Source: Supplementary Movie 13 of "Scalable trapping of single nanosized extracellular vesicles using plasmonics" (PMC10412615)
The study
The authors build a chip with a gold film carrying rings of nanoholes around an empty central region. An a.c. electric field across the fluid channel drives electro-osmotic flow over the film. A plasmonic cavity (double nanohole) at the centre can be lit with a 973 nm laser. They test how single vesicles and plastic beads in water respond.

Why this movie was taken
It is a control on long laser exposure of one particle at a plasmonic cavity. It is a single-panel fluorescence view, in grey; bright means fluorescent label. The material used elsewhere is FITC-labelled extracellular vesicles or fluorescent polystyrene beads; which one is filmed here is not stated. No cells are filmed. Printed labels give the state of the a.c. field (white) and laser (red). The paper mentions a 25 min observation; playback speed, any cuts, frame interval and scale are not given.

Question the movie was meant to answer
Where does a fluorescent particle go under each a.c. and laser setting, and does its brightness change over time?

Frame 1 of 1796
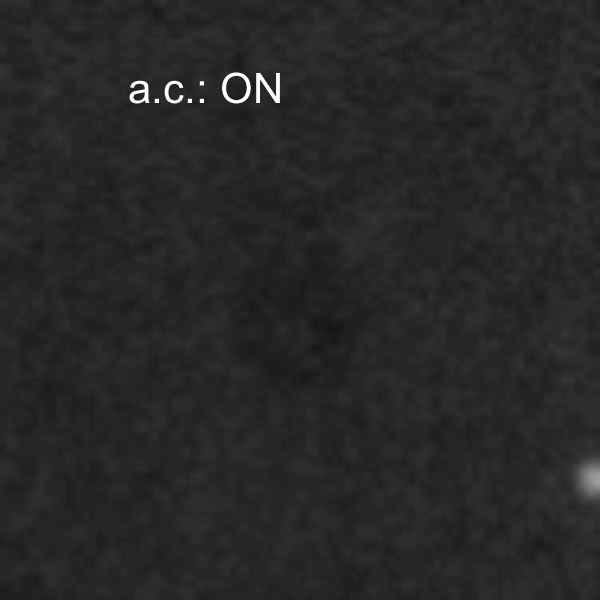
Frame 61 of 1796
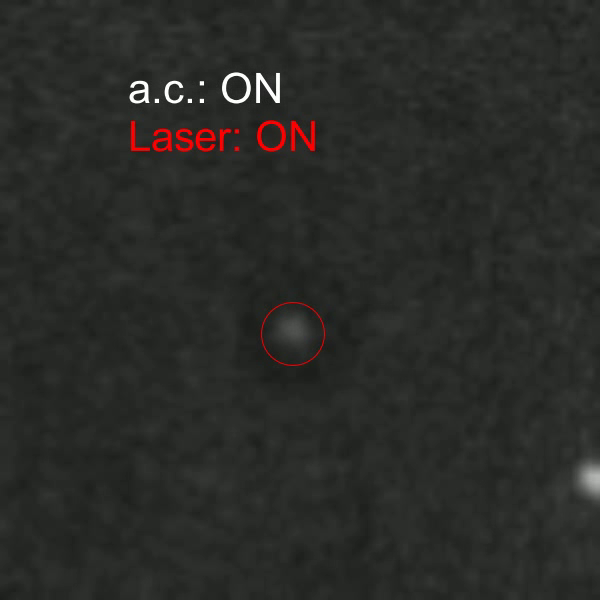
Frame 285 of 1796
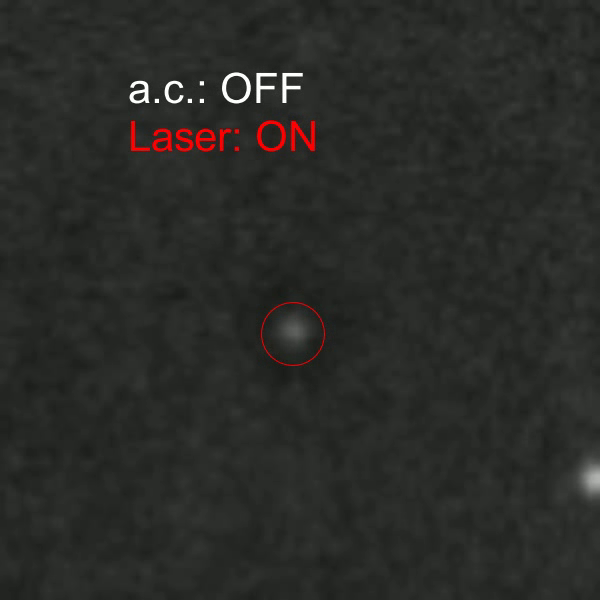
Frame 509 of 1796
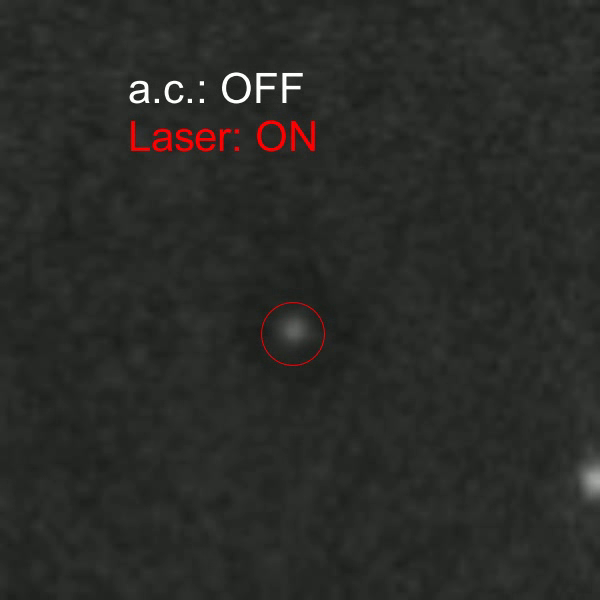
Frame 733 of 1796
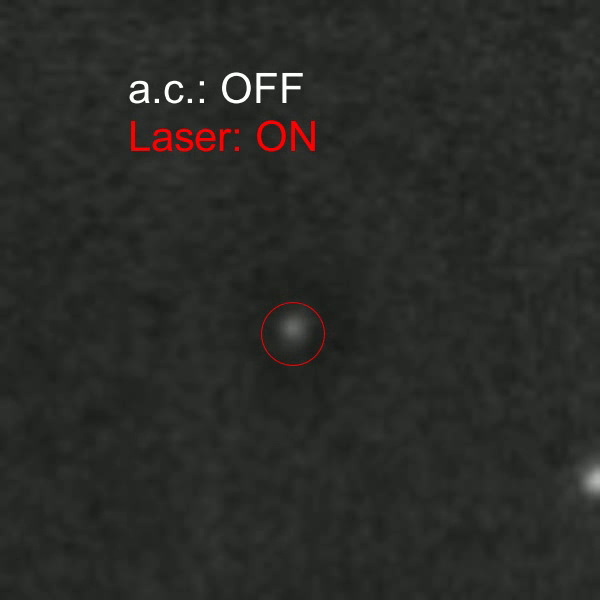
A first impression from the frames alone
The particle may drop into the optical well in a delayed second step, after the flow has parked it there. By measurement in the notes, the particle sits at the cavity with a broad, jittery spot for about 60 frames after the laser label appears. Around frame 120 its spot narrows by about 15% and its jitter roughly halves along one direction, while total fluorescence is unchanged. This is about 17 frames before the label changes to a.c. off, which is longer than the few-frame caption errors seen at the fluorescence switches. Inference: capture may have two stages, with the particle hovering in the flow stagnation zone until it enters the short-range optical well by chance. A late a.c. label or a late real laser onset would give the same trace.

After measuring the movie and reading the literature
Trapped particle tightens before field-off label
One trapped nanoparticle's spot sharpens and steadies about 18 frames before the movie says the electric field was switched off; a late label is the likeliest cause, but two control movies disagree and the real switching times are hidden.

The test that would decide this, a log of when the field and laser really switched, is not available, and the two usable control movies disagree. What follows concerns one event in one particle.

A fluorescent nanoparticle is swept by electrically driven flow to the centre of a nanohole ring, where a laser-lit cavity can hold it. The first reader saw it settle in two steps. The step is real: sigma falls from 11.37±0.52 px (frames 61-118) to 10.01±0.32 px (121-136) and stays low, with the change point at 121. Vertical jitter falls from 2.47 to 1.38 px, horizontal jitter not significantly, and total light is constant. A stationary neighbour hardly changes, so this is not refocusing. Nothing detectable happens at the laser label (61) or the a.c.-off label (by 139).

Movie 4 supplies one verified field-off, because bystander vesicles escape at the labelled image. Its held particle narrows then, from 1.538 to 1.411 px (p=1e-6); of 61 circular shifts of the label pattern only the true one matches. It widens to 1.534 px after the field-on label, but no returning bystander confirms that switch. This agrees with the paper, which shows a loose trap with field plus laser and a tight one with laser alone, and blames the cavity's own outward flow (Fig. 4f, Supplementary Fig. 2).

Movie 5 points the other way. Its particle is already narrow (1.340 px, ten images) under a field-on label and unchanged at field-off (1.342 px, p=0.80). If that label is right, the laser can tighten the trap with the field still on. But it does so promptly: the stage stops between frames 217 and 221, and the spot is narrow at 221. So a tight spot under a field-on label occurs in 1 of 2 controls, and a delayed second step in 0 of 2.

My ranking for Movie 13 is a late field-off label (about 50%), delayed capture (25%), late laser onset or alignment (20%) and artefact (5%). The first is favoured by Movie 4 and by the silent field-off label, yet Movie 5's label is silent too, and captions at visible events are accurate to a few frames. Movie 13's crop has no bystander that would expose a late field-off caption (inference). The reviewers' page with stills of this experiment gives no switching times.

Seen: the step and the Movie 4 coincidence. Untested: cause, particle height and mechanism. The tight and loose states are already in the source paper; only the 18-frame offset is unreported. Repeated loadings with logged switches, the field left on and a bystander in view would settle it.

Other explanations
A. Delayed capture with a.c. still on (the reader's idea): about 25%. For: labels taken at face value; Movie 5 suggests a tight state can exist with a.c. on. Against: a variable delay is seen in 0 of 2 controls. In Movie 5 the stage stops between frames 217 and 221 and the spot is already narrow at 221, the next unique image, so pinning is prompt. In Movie 4 the particle never narrows in 15 a.c.+laser images. Fig. 4f's a.c.+laser cloud is broad.
B. Late real laser onset, or late alignment of laser and cavity, at about frame 120 with a.c. on: about 20% (raised). For: no change at the laser label; Movie 5's particle tightens as soon as laser and cavity line up. Against: in Movie 4 the laser label brings no significant width change (1.562 to 1.538, p=0.23), although x jitter does fall (0.417 to 0.217 px).
C. Focus, compression or fitting artefact: about 5%. Against: stable neighbour, background and flux; circle masked; change far outside later blocks.

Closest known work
PMC10412615 (source, opened): same device and same tight laser-only against loose a.c.+laser scatter (Fig. 4f); it gives steady states, not timing or spot width. PMC11376433 (opened by keyword passages): a double nanohole on a nanopore under voltage bias; it reports force balance and trap-entry rates by light transmission, and no delayed second step after field parking in the passages read. PMC8526587 (opened by keyword passages): a numerical dual-mode tweezer with a long-range mode then a short-range well; conceptually the nearest to two-stage capture, but optical and simulated. PMC12369594: listing only. Five searches found no report of delayed optical capture in this kind of trap. What is left as new: only the unexplained 18-frame offset in one event.

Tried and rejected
Refocus or display scaling: neighbour and background stable. Repeated frames: none in frames 61-148. Chip sharpness shows no step in Movie 4 at 161 (0.515-0.541 throughout) or in Movie 5 after the stage stops (0.64-0.67). Movies 6 and 12 cannot test the switch: Movie 6 starts with a.c. off, Movie 12 has no a.c. flow. Verifying Movie 4's a.c.-on by returning bystanders failed: none returned. Movie 5 as a clean repeat of the a.c.-off effect failed. A dimming of Movie 13's neighbour over 25 min was not interpreted, because it is cut by the frame edge and the view drifts. Two further folders already in the sandbox look like Movies 1 and 11; only Movie 1 was measured, for label accuracy.

